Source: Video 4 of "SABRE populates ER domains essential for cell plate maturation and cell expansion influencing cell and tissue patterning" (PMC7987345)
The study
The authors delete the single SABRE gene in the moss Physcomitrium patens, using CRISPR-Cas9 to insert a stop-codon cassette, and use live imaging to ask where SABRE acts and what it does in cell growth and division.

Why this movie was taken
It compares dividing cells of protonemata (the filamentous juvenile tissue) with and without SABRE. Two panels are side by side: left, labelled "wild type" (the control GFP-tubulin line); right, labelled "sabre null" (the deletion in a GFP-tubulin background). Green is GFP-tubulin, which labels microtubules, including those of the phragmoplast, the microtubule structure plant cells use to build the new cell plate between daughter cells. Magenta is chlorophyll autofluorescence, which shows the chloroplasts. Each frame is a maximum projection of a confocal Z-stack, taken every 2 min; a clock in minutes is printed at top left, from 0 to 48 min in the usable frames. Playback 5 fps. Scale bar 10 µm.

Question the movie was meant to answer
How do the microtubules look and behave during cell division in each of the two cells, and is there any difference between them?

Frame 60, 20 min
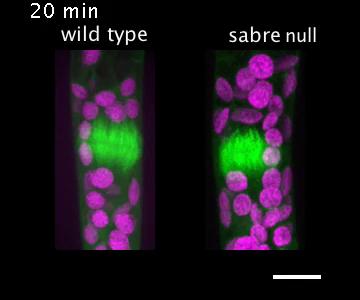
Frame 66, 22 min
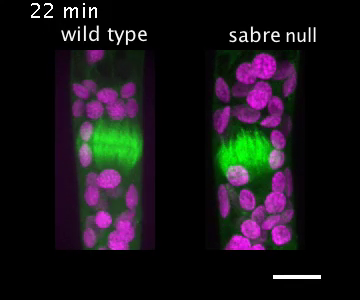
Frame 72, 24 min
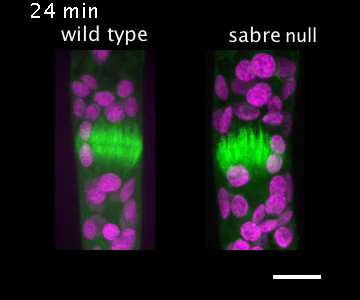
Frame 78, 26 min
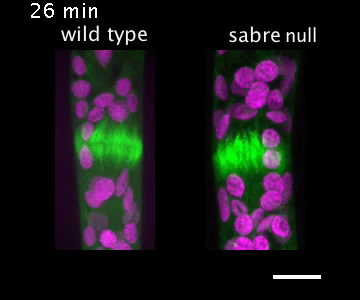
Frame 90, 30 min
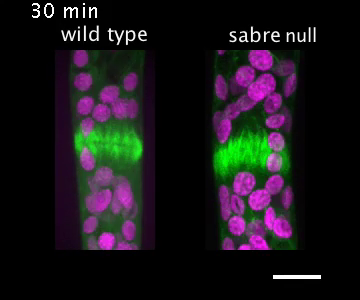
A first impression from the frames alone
The null array never shows the dark midline that wild type has from 18–20 min. Seen: wild type gains a thin dark transverse line well before its array shrinks, and it persists until it merges with the probable new wall. The null shows none, although lengthwise gaps of similar size are resolved in the same array. The difference therefore comes before the failure to clear and may be an early sign of its cause. Inference: the two microtubule sets may overlap too far, meet on a wavy surface, or lack the material that excludes tubulin there. Tilt of the array in depth could also hide a normal midzone in a maximum projection.

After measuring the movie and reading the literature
Missing dark midline may be a viewing effect
One normal moss cell shows a faint dark line across its dividing microtubule array and one mutant cell shows no clear line, but the mutant array is bowed and the flattened image cannot tell whether the line is truly missing or only hidden.

The test that would decide this, single focal planes through an edge-on null phragmoplast, cannot be run on the published movies. What follows rests on one wild-type and one null cell.

Moss cells build a new wall inside a phragmoplast, two facing sets of microtubules that meet at the future cell plate. The first reader saw a dark transverse line in wild type from 18-20 min and none in the null.

The pixels support a weaker version. After merging repeated frames, the wild-type line is a 4-7% dip at 18-24 min and about 5% at 30-32 min. The null scores 0.025 or less throughout. An artificial 8% line laid on the null was recovered at most times, poorly at 26 min. Against a strict "never", the null slightly exceeds its scrambled controls at most times and exceeds wild type at 28 min.

The line itself is biologically real: in both tubulin cells of Video 7, single planes show a tubulin dip on the SABRE or ER plate line.

The null array is also a different shape, bowed by 5-8 pixels at 18-24 min and 11-13 pixels, about 2 micrometres, later; wild type bows at most 4 before its array dissolves. A bent or tilted midzone can vanish in a maximum projection. In a toy model calibrated near the wild-type dip, 15 degrees of tilt almost abolishes it and a 1.5-micrometre dome halves it. The same model limits this explanation. Tilt of a solid disc barely produces bowing, so the bow indicates a dome; the dome alone leaves a larger dip than the null shows; and tilt usually makes the projected array taller, whereas the null is not taller. A dome plus some tilt would fit, but the tilt is unmeasured.

The paper reports array persistence in 10 of 10 null cells and control-like photobleaching recovery, with no mention of the midline in the passages read. Fig. 3A shows the same two cells and the same difference. One control image in its photobleaching figure also lacks a crisp line. Plate ER buckles in 31 of 31 null cells, but in Fig. 6B it is straight at 0-12 min and buckles only at 18-24 min after envelope reformation, so published buckling may be too late to explain the earliest difference. Null plates do carry ER and membrane dye.

An Arabidopsis aurora-kinase mutant joins array persistence to faulty midzone cross-linking, but its gap is wider.

Conclusion: a modest difference in one cell pair. Projection of a bowed, perhaps tilted array is the leading explanation at about 50%; a primary midzone defect (25%) or late or wavy plate material (20%) remain open. No mechanism is shown.

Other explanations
(1) Real midzone defect in null (overlap not trimmed or plus ends scattered along the axis), about 25%. For: an injected line is detected at most times; points (a), (c), (d) above. Against: n=1 cell; FRAP recovery like control; paper describes expansion as normal. Needs MAP65 or plus-end marker in null; not available. (2) Real but secondary: the plate membrane or ER that excludes tubulin is late or wavy, about 20%. For: in 2 of 2 Video 7 cells the tubulin dip lies on the SABRE or ER line and rises as it brightens (0.007 to 0.289, 6-10 min; 0.020 to 0.094, 3-12 min), although it then falls to 0.136 and 0.008 at 14 min as the array clears. Against: null plates do carry ER at 0 min in Fig. 6B and FM4-64 in Fig. 8A. Needs tubulin plus plate marker in null. (3) Contrast, chloroplast overlap or compression alone, about 5%: lengthwise streaks are resolved and injected lines found.

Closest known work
Nearest opened: PMC7987345 (source, text and figures): same two cells, persistence and plate-ER buckling; left as new is only the unremarked weaker midline and the bow of the tubulin array, in 1 null cell. PMC11074315 (passages opened): Arabidopsis aur1 aur2, persistent solid phragmoplast with MAP65-3 spread too widely; same link of persistence and abnormal midzone, but the gap is wider rather than absent, in another gene and species. PMC10355833 (one passage opened, no dark-line result; abstract read): SAC9 and MAP65-3 at the plate edge. PMC7866812 (abstract only, not opened): katanin mutant with aberrant phragmoplast. A 2017 Curr. Biol. paper on overlap shortening is known only from a reference list; a title search did not return it.

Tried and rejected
First null crops misplaced by about 20 px, redone in a check. First dip score biased downwards by streaks, replaced in a check. Saturation rejected. Null repeat in Videos 12 and 14 failed. First tilt model used dips far deeper than WT and did not measure bow; a calibrated model showed tilt does not explain the bow and dome alone does not remove the line, so confidence was lowered from 65% to 50%.

